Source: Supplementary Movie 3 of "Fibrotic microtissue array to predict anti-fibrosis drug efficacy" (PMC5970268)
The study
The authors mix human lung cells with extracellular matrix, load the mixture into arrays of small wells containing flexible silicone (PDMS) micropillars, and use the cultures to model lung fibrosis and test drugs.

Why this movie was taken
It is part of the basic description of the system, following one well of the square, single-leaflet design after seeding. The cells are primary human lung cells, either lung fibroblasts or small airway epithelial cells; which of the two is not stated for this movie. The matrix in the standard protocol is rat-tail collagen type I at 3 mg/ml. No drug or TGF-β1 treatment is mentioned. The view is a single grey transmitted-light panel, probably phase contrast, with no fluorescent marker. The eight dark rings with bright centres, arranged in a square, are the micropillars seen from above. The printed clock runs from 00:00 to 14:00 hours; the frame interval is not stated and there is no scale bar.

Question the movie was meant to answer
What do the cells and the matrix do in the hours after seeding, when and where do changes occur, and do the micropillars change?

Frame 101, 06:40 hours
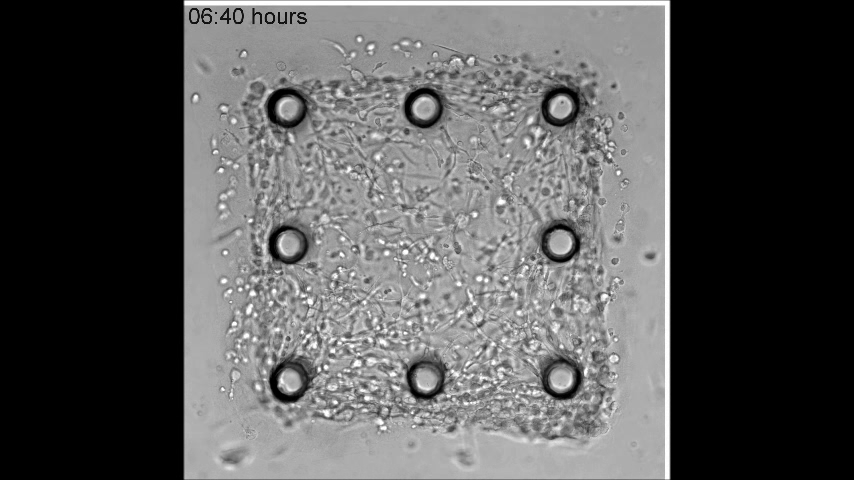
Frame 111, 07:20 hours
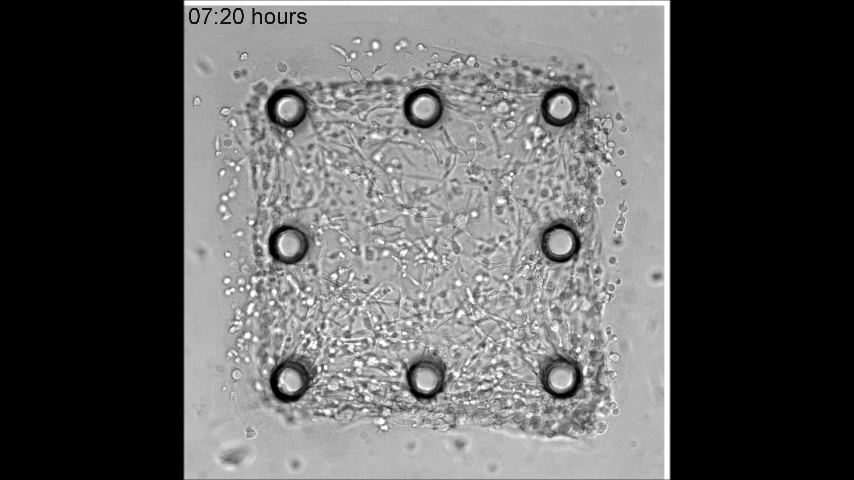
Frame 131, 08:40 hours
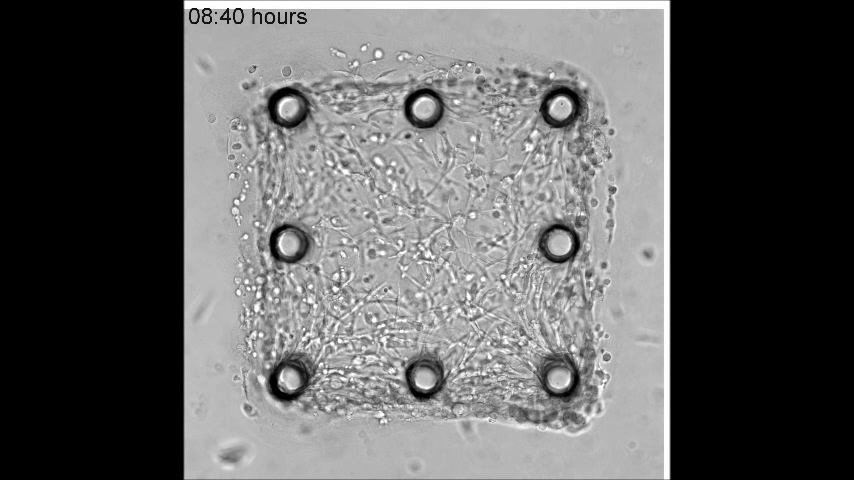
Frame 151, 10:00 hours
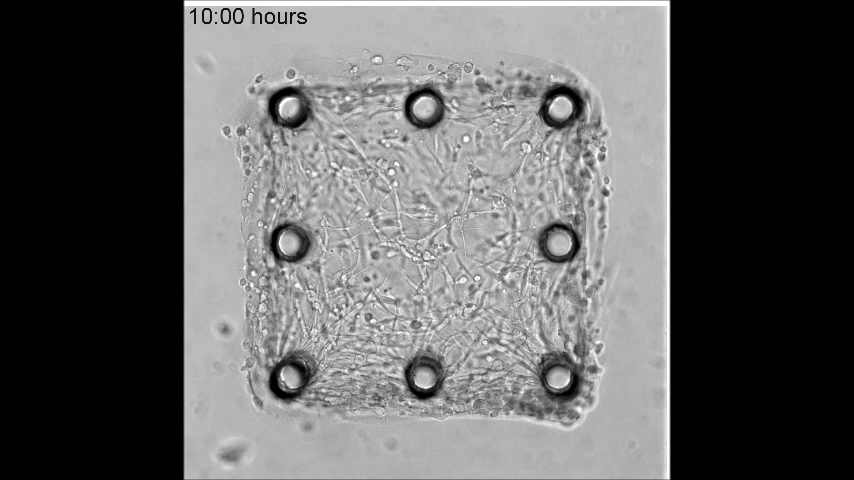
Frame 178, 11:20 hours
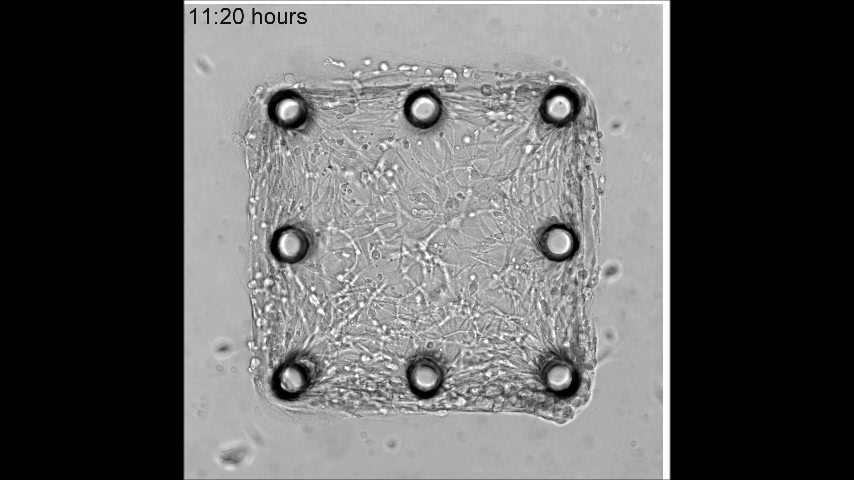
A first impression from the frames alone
A nearly cell-free transparent skirt with an outward-bulging edge surrounds the tensed inner tissue. Seen: a faint smooth edge curves outside the dense cell rim from about 07:20 to 08:00 onward, convex around the corner pillar and along the sparser row, and it is still there at 13:20. At 03:20 the visible border at this corner was notched inward. Established: a free edge under tension between anchors is expected to bow inward or straighten. Inference: the convex edge therefore marks a slack layer, mechanically distinct from the cell-rich sheet, perhaps gel at another height or a region with too few cells to load it. It could also be matrix swollen or deposited later. A two-layer tissue would mean that visible outline area is not a simple readout of contraction.

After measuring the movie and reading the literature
Clear gel margin lags, then joins the tissue
In the one well filmed, a faint cell-poor margin with a rounded edge surrounds the cell-rich tissue for hours; it looks like original collagen gel, carries a few cells, shrinks inward somewhat behind the inner tissue and is gone by 14 hours, and whether it is a separate layer was not tested.

When a cell-seeded collagen gel shrinks around pillars, its true edge and the edge of its dense cell layer need not coincide. The first reader saw a faint rounded skirt outside the cell-rich tissue and inferred a slack second layer. Depth was not imaged and only one real well exists, so layering, cause and repeatability are untested.

The skirt is real: finely granular, convex at the upper-right corner and along the top row, against structureless medium. Three parts of the description change. Similar texture lies outside the notched rim from 03:20 and is lost first further out, then nearer, as an inward-moving edge would do; so the zone is probably old gel, not new matrix. It is not cell-free: 3 of 3 features followed in it moved inward. It does not persist: it narrows and by 14:00 lies against the rim.

Does it move with the tissue? Broadly, but with a lag. In 9 of 9 combinations of side and time, the outermost points shortened their distance to the pillar line by a smaller fraction than points nearer in, by 0.03-0.19; in 5 of 9 they moved no further than their inner neighbours. Both long-tracked skirt features nearly stalled from 04:00 to 06:00 while a rim feature advanced, then jumped 7-8 px. This partly favours the first reader's less-loaded outer region. Some of it may come from the fixed reference line, and, on the right, static wall marks. Bright and dark features, a crude stand-in for height, moved alike within 2 px in 29 of 32 bins, with three exceptions of 3-7 px. That gives little support for two sliding layers but cannot exclude them.

The convex edge does not require a second layer. Gel spanning anchors bows inward, as in the authors' simulation in Supplementary Figure 12; gel overhanging the pillar ring can keep a rounded, low-stress margin, as in their simulations of one continuous sheet. That this is why the real edge is convex is an inference.

The best account is the cell-poor outer part of the original gel retreating behind the tissue, possibly with a bevelled edge or brief holding at the well wall. The paper simulates the low-stress margin but, in the passages read, does not mention the transient skirt. The nearest opened literature case separates cells and collagen in depth over days. In this well, outline area in the first half-day depends on which edge is traced. The formed tissues pictured fit closely to their pillars, so later area measurements are probably unaffected (inference).

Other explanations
1) Bevelled edge of one thick gel, its two faces retracting differently. For: rim and skirt cells often have opposite contrast; outer lag; thickness also compacts in simulation. Against: bright and dark features move alike in 29 of 32 bins, though 3 of 32 differ by 3-7 px. May coexist with the best account; about 0.35 as contributor.
2) Mechanically separate slack layer. For: outer lag in 9 of 9 sets, early stall of 2 of 2 long-tracked skirt features, notch and convex edge together. Against: it follows the tissue inward and vanishes by 14:00. Not excluded; about 0.15.
3) Outer gel held for a time by the well wall, then released. For: stall to 06:00 then a 7-8 px jump. Untested; about 0.2 as contributor to the lag.
4) New or swollen matrix. Against: texture from 03:20, margin only retreats. About 0.03.
5) Halo or meniscus. A bright phase halo accompanies the late edge, but the skirt has texture, filaments and moving cells. About 0.03.

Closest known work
PMC5970268 (source; passages and figures opened): simulates a low-stress outer margin, does not describe the transient skirt in the passages read. PMC5001707 (opened in passages): fibroblast collagen tissues on 12 posts develop a cell-poor collagen core and cell-rich surfaces, mostly by 48-72 h. Same: cells and collagen need not coincide. Differs: in depth, opposite placement, later, fibronectin-dependent. PMC4980669 (opened in passages): two-pillar lung microtissues start compacting several hours after seeding and form by 12-24 h; no margin in the passages read. Left as new: only that, in one well, a cell-poor lateral gel margin lags and then joins the tissue within 14 h.

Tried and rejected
Automatic skirt segmentation ran to the field border; areas discarded. Outermost-step radii often locked onto cells or the pillar ring; only top-right values matching the visible edge are used. Absolute pillar deflection not used because of 1-3 px jitter. My first reading of nearly uniform compaction was withdrawn: the outer lag is present in 9 of 9 sets. Seven literature searches gave nothing closer.

